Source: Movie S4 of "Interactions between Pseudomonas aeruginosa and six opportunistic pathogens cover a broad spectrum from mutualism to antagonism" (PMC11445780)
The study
The authors grow Pseudomonas aeruginosa alone or together with one of six other opportunistic pathogens on agarose pads, follow them from single cells to microcolonies by time-lapse microscopy, and measure colony area, shape, direction of growth and other growth behaviour.

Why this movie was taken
It is the representative co-culture of P. aeruginosa PAO1 with Enterococcus faecium (DSM20477), inoculated from a 1:1 mix at low density on 1.3% agarose with reduced-strength tryptic soy broth, at 37°C. P. aeruginosa carries a constitutively expressed, chromosomal GFP (green); E. faecium is untagged and seen only in phase contrast (grey). Single panel, both channels overlaid, 60x phase oil objective, drift-corrected. One frame every 10 min; the printed clock runs from 00:00:00 to 09:50:00 (h:min:s). Scale bar 10 µm.

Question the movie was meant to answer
How do colonies of the two species grow when they share a surface, and does either species' growth, colony shape or direction of growth depend on the other?

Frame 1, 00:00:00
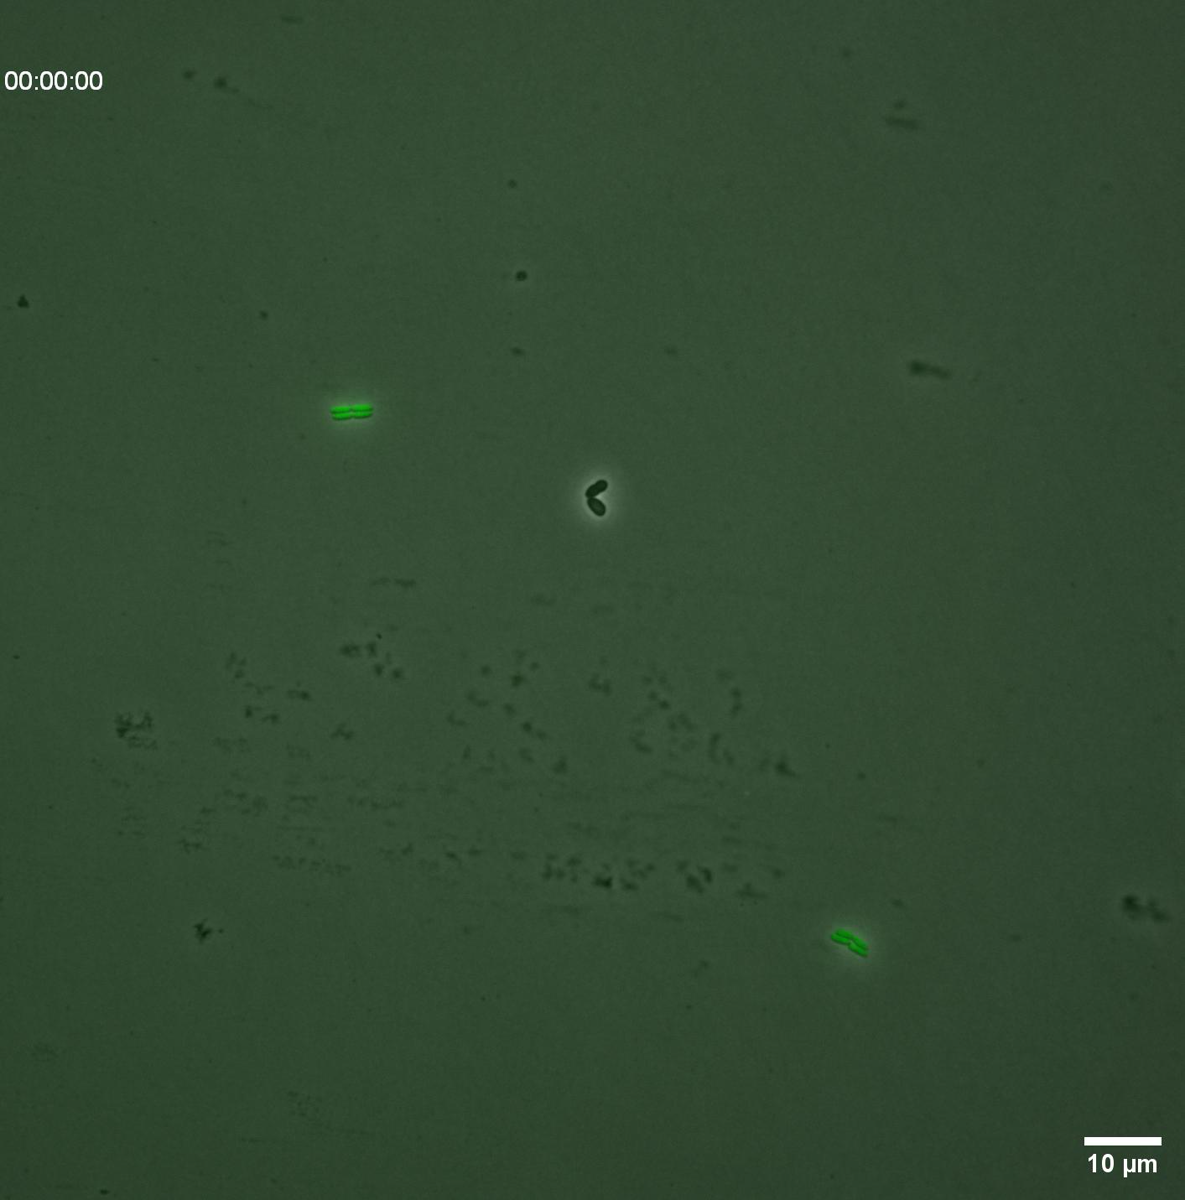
Two opportunistic pathogens with contrasting lifestyles have been placed on a nutrient pad to found microcolonies. Pseudomonas aeruginosa is a Gram-negative rod that elongates along its sides, divides across its middle and, in other work, crawls over surfaces by retracting type IV pili. It also secretes siderophores and respiratory inhibitors, such as HQNO, that can harm Gram-positive bacteria. Enterococcus faecium is a non-motile, fermentative ovococcus that divides at midcell, leaving pairs or short chains, and releases lactic acid. Each could affect the other by taking nutrients, by diffusing products through the agarose, or by pushing on contact. The experiment asks whether any of these changes growth, colony shape or direction of growth. GFP is constitutive, so it identifies P. aeruginosa rather than reporting a response.

The founders are still far apart. Two P. aeruginosa clusters each appear to hold four short rods packed two by two, which suggests that each descends from one cell after two divisions, with daughters already lying side by side instead of end to end. The only clear E. faecium is a pair of ovoid cells joined at one end in a V, probably recent sisters. It lies about 35 µm from the nearer P. aeruginosa cluster and nearly 70 µm from the other, so contact is impossible for now and any early influence would have to diffuse. One frame cannot show growth or interaction.

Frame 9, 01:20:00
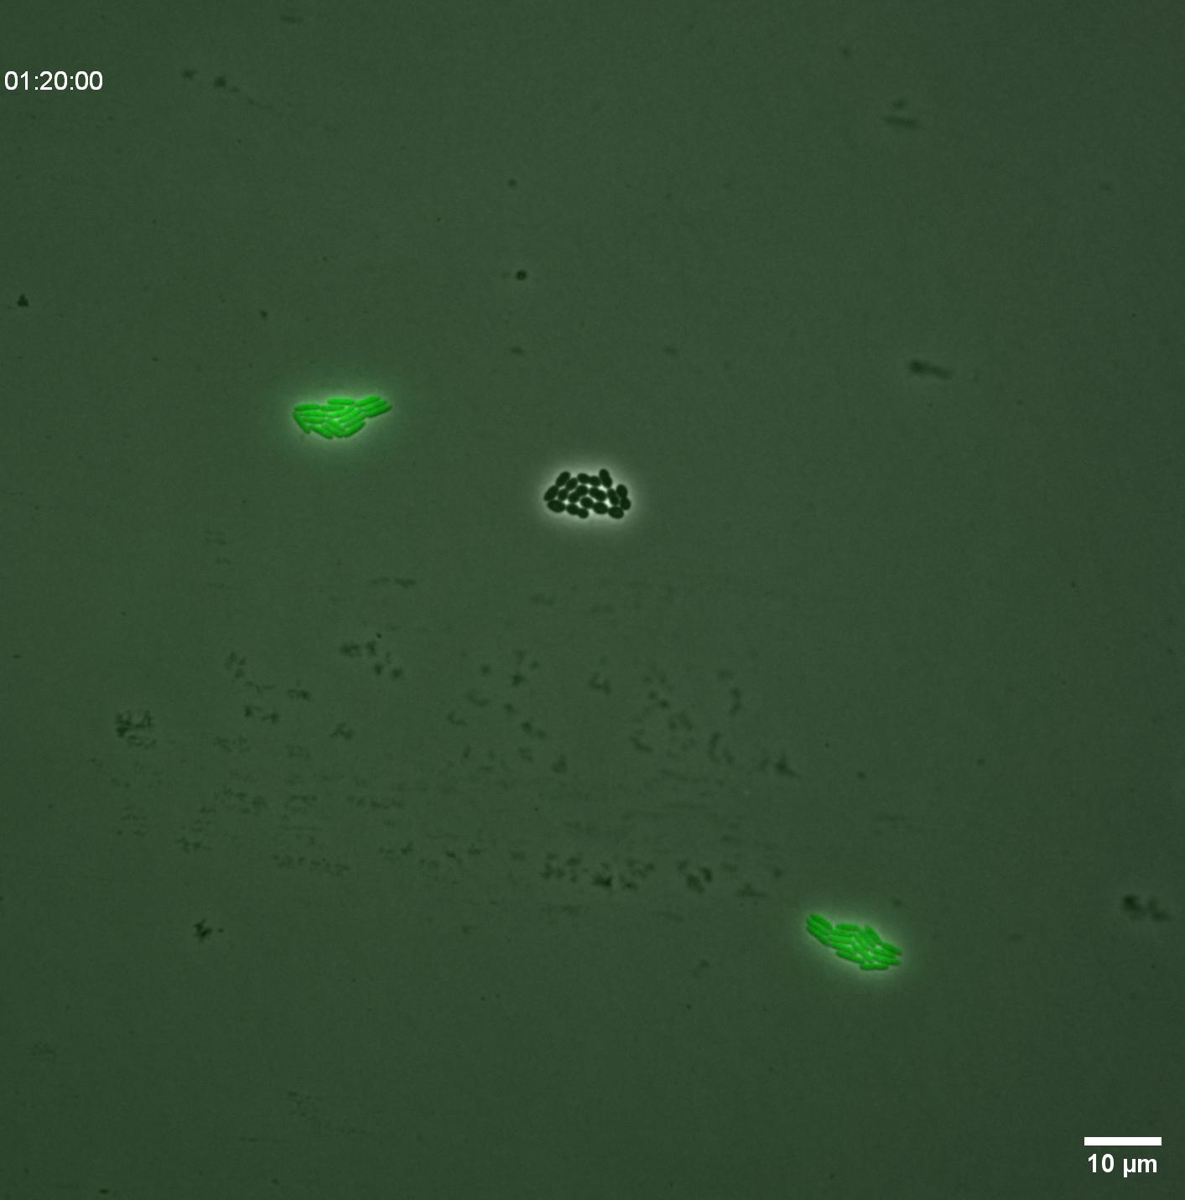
Both species are now dividing on the pad with no sign of a long lag, and E. faecium is so far only slightly ahead. Its footprint has grown about sixfold in 80 minutes, a doubling every 30 minutes or so, against about fivefold for each P. aeruginosa cluster, a doubling every 34 minutes or so. Its founding pair has become roughly 20 ovoid cells, but the founders were already constricting, so counting from two cells would exaggerate the lead. The two P. aeruginosa clusters lie at different distances from E. faecium yet have grown to similar size, so nothing yet suggests inhibition by a diffusing product.

Each species builds its own colony shape. The V of E. faecium closed by 30 minutes into two parallel rows, which lengthened, bowed and then broke into a compact patch, probably because cells still joined at their poles buckle as they grow. P. aeruginosa rods slide alongside one another, keeping an aligned, lens-shaped colony. The nearest edges remain over 20 µm apart, and neither species shows clear movement toward the other.

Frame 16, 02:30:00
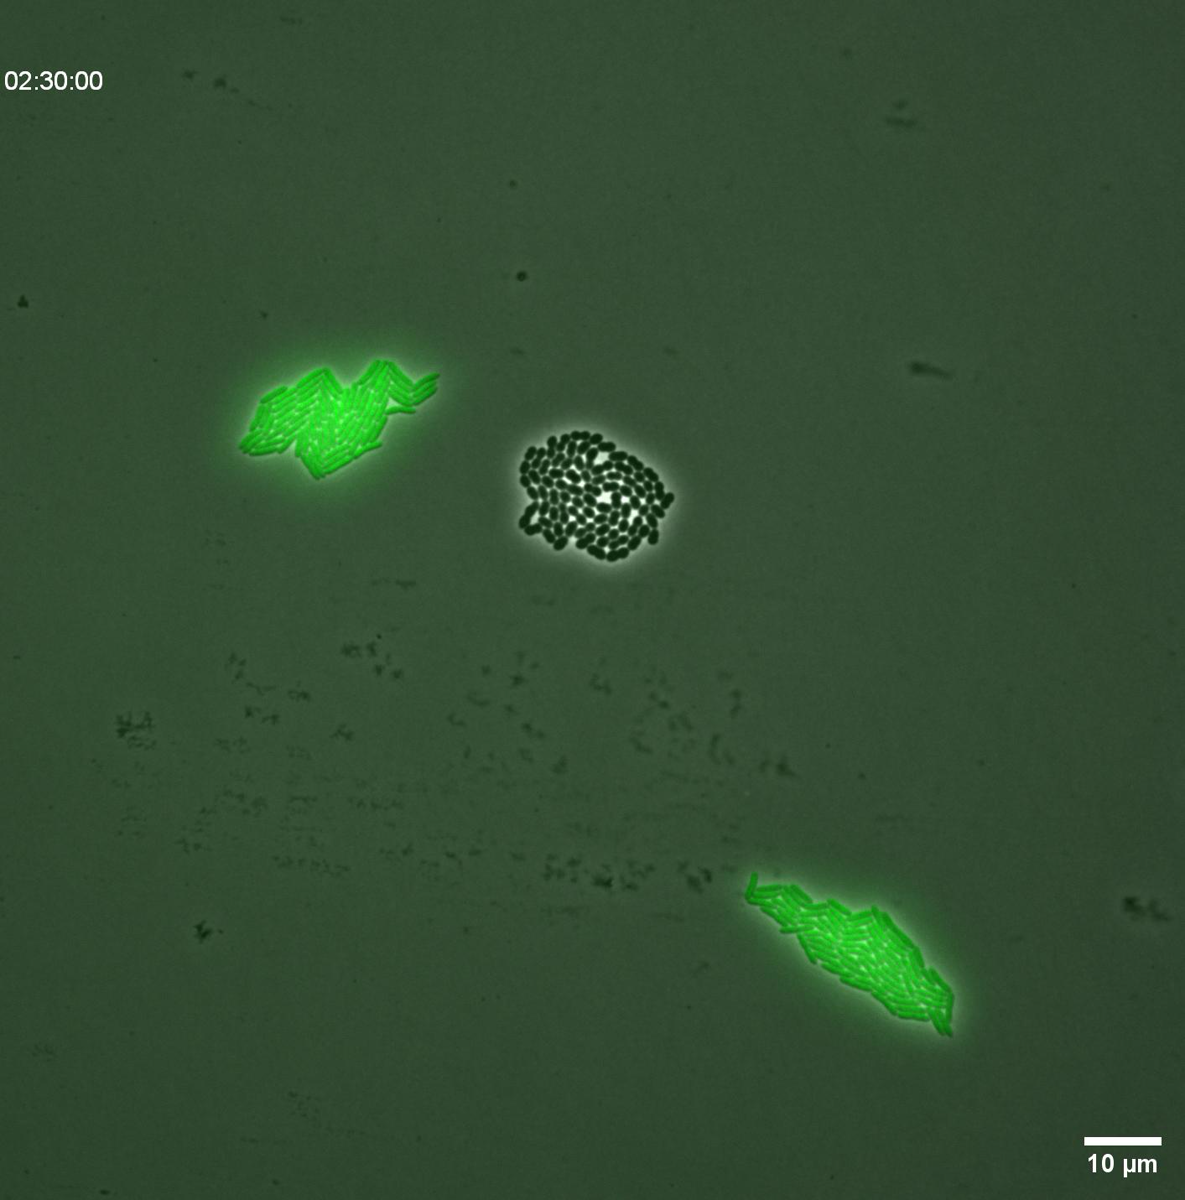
Both species are still growing fast, at nearly the same rate. Over 70 minutes the E. faecium colony and both P. aeruginosa colonies each expanded roughly fivefold in area, a little over two doublings at about 30 minutes each. The near and far P. aeruginosa colonies still match in size, so neither species shows visible inhibition.

Cell shape seems to drive the diverging architectures. P. aeruginosa rods push mainly along their length. The far colony stretches into a spindle, while the near one folds into zigzag blocks of aligned rods, probably because elongation compresses rods that friction or adhesion holds in place. E. faecium first curled into a crescent, then filled the bay to become a rounded single layer with a few internal gaps, as short ovoid cells turn easily.

The gap has narrowed to about 15 µm, but colony centres barely moved, so expansion explains the approach better than directed movement.

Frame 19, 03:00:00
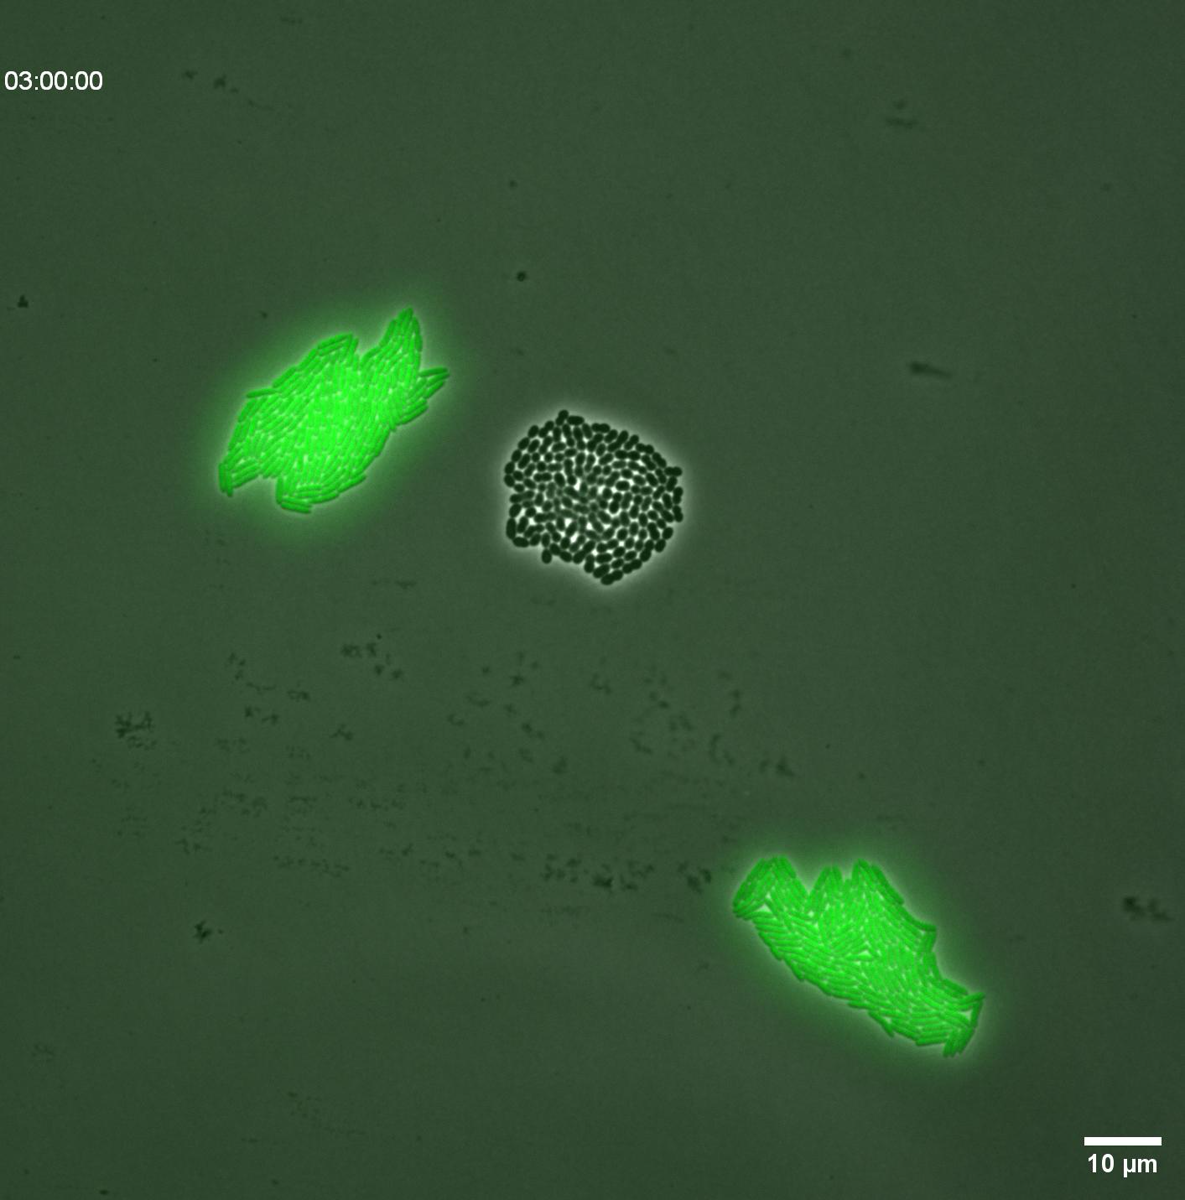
Both species keep growing, but E. faecium now spreads across the surface more slowly. Each P. aeruginosa colony has roughly doubled in area in 30 minutes, whereas E. faecium has expanded only about 1.5-fold. This need not mean inhibition: its cells filled the internal gaps, and by 03:00 several central cells look paler and blurred, as if tilting out of focus. Crowding pressure is probably starting to push cells upward, so area may begin to underestimate growth. The brighter GFP at the centre of the near P. aeruginosa colony could likewise reflect overlapping cells, but summed glow from packed neighbours would look similar.

The far P. aeruginosa spindle has broadened and folded into notched blocks, while the near colony's zigzags have largely merged into an aligned body. Folding therefore looks intrinsic to growing rods rather than a response to E. faecium. The near colony lengthens mainly alongside its neighbour, not toward it, and the gap remains about 12 µm.

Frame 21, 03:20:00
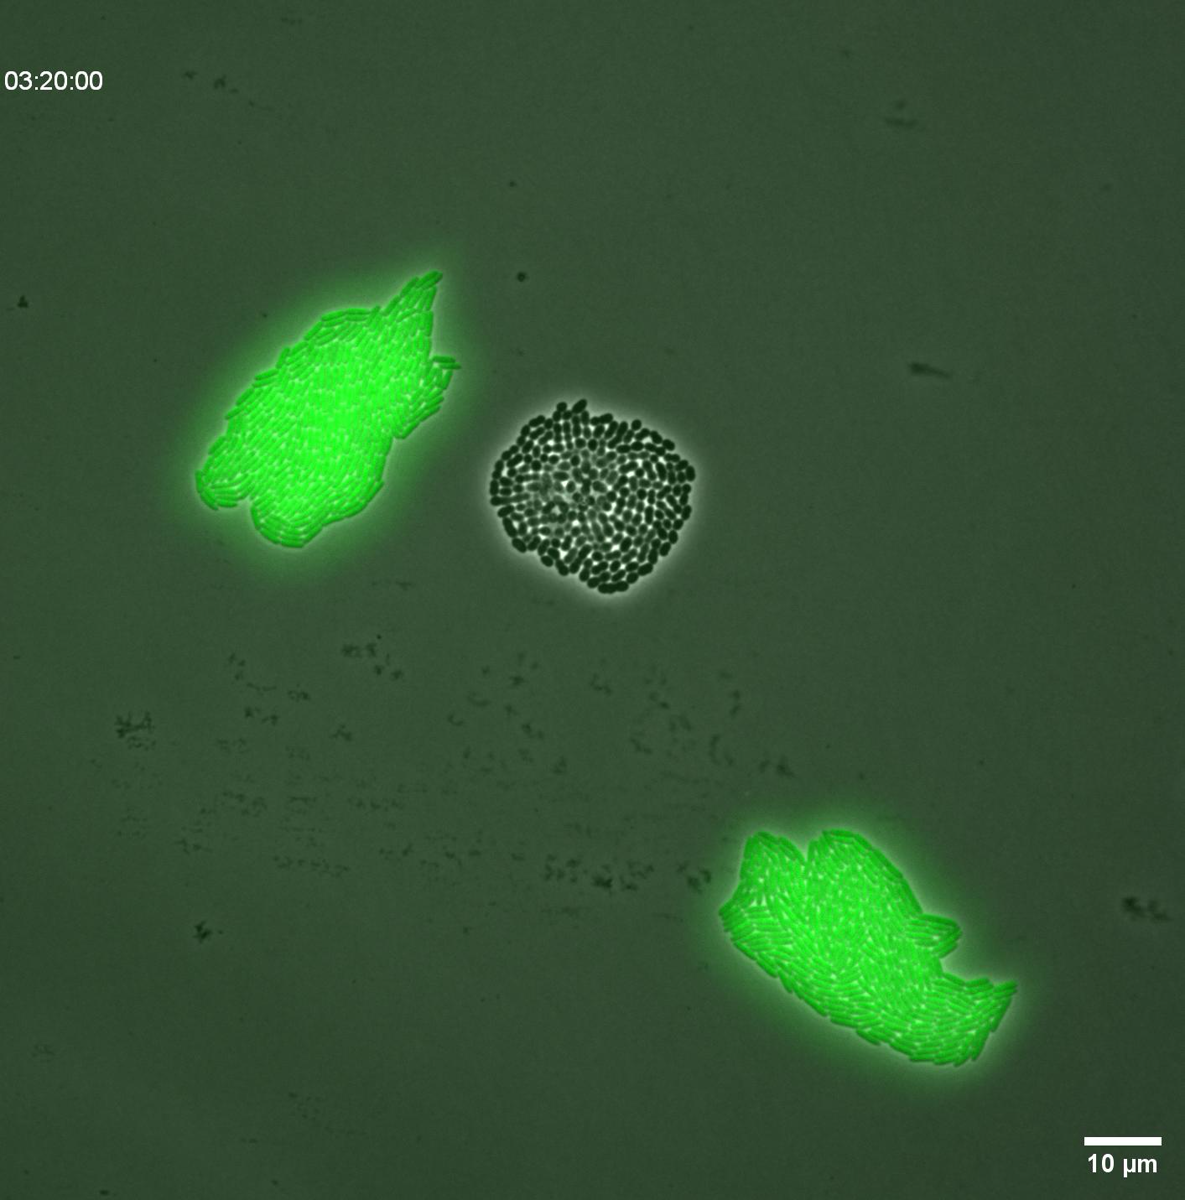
Crowding is now starting to turn the flat E. faecium monolayer into a layered colony. Near its middle, sharp dark cells overlap paler, blurred ones, strengthening the idea that pressure lifts cells out of the layer. The footprint grew only about 1.25-fold in 20 minutes, against roughly 1.55-fold for both P. aeruginosa colonies. In E. coli microcolonies under agarose, spreading likewise slows abruptly when a second layer forms near the centre [PMC4208374], so some E. faecium growth is probably going upward; slower division cannot be excluded. The rim stays tightly packed and has rounded as short cells filled its notches.

P. aeruginosa rods behave alike near and far from E. faecium: bundles widen and merge, closing clefts, while others splay from the margins. The near colony's longest point advanced about 6 µm past E. faecium, and its lower lobe also expanded, whereas the short prong beside E. faecium moved little. The gap has shrunk to about 10 µm, consistent with growth along rod axes rather than attraction, with no visible inhibition from the neighbour.

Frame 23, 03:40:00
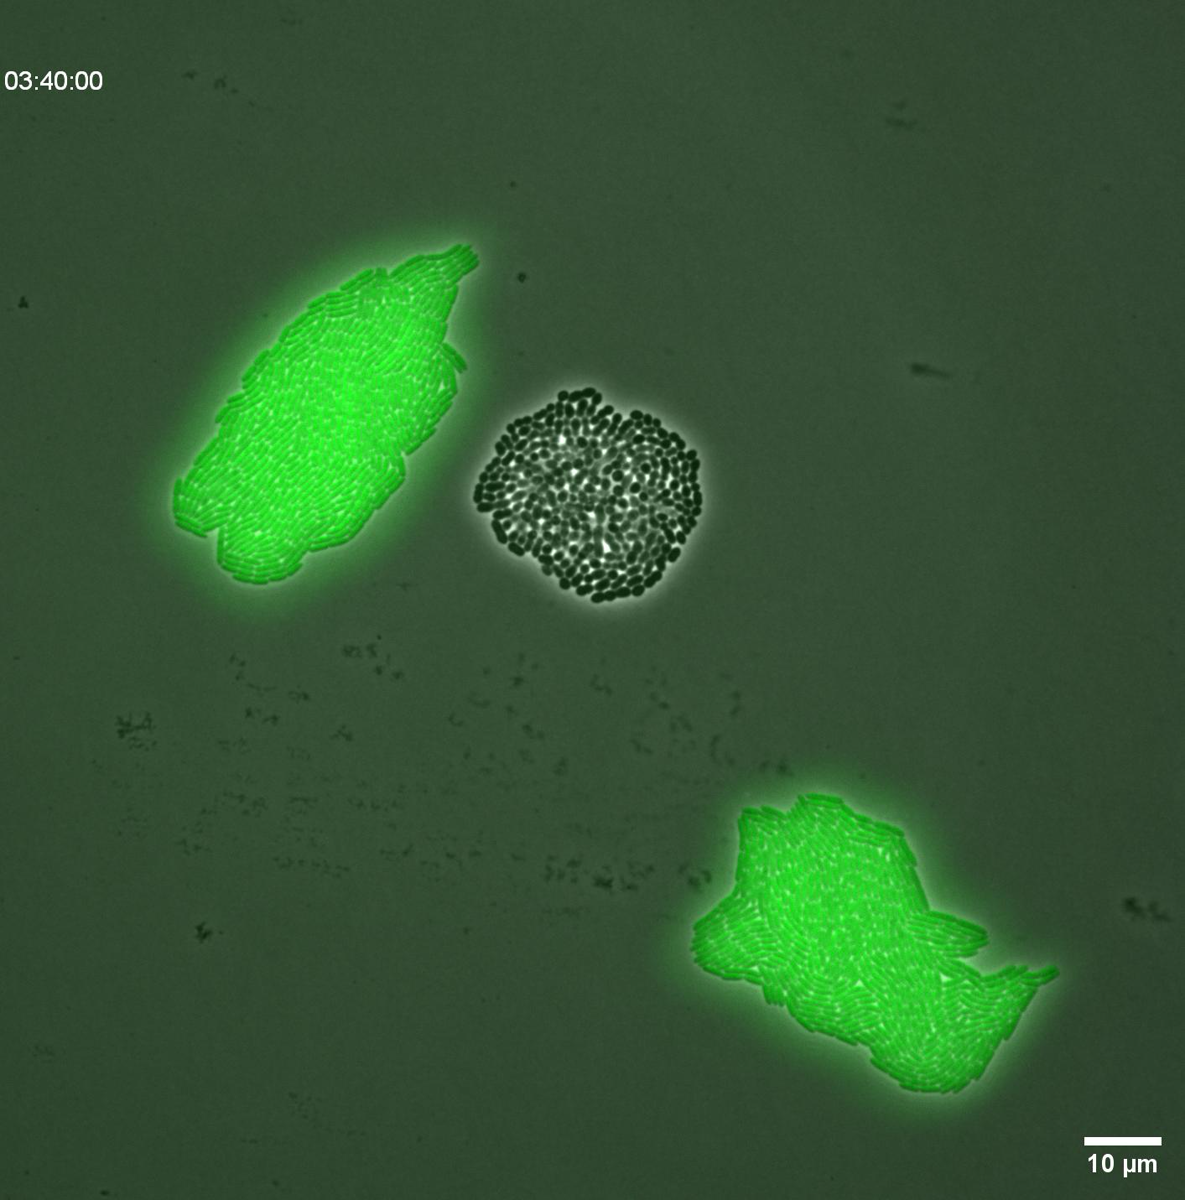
Growth from within each colony keeps reshaping both species while they remain about 7 µm apart. Both P. aeruginosa colonies expanded nearly 1.5-fold in 20 minutes and E. faecium about 1.2-fold, so the difference in spreading persists without obvious inhibition by proximity.

The near P. aeruginosa colony elongates at both ends, by 5 to 6 µm each, as its largely aligned rods lengthen and divide. The short prong beside E. faecium barely advances, then swings against the colony flank, which argues against rods reaching toward their neighbour. Far from E. faecium, expanding bundles close one cleft while a few rods extend into a thin point, again making irregular shape look intrinsic.

In E. faecium, dark rounded cells now overlie paler ones through much of the interior, while the rim stays sharp, as expected if layering is spreading. GFP dims by about a tenth in both P. aeruginosa colonies in the last 10 minutes. An imaging change or the start of a physiological one could each do this; because both colonies dim together, proximity to E. faecium is not the cause. The near centre now resolves as packed rods, weakening the earlier suggestion of overlap there.

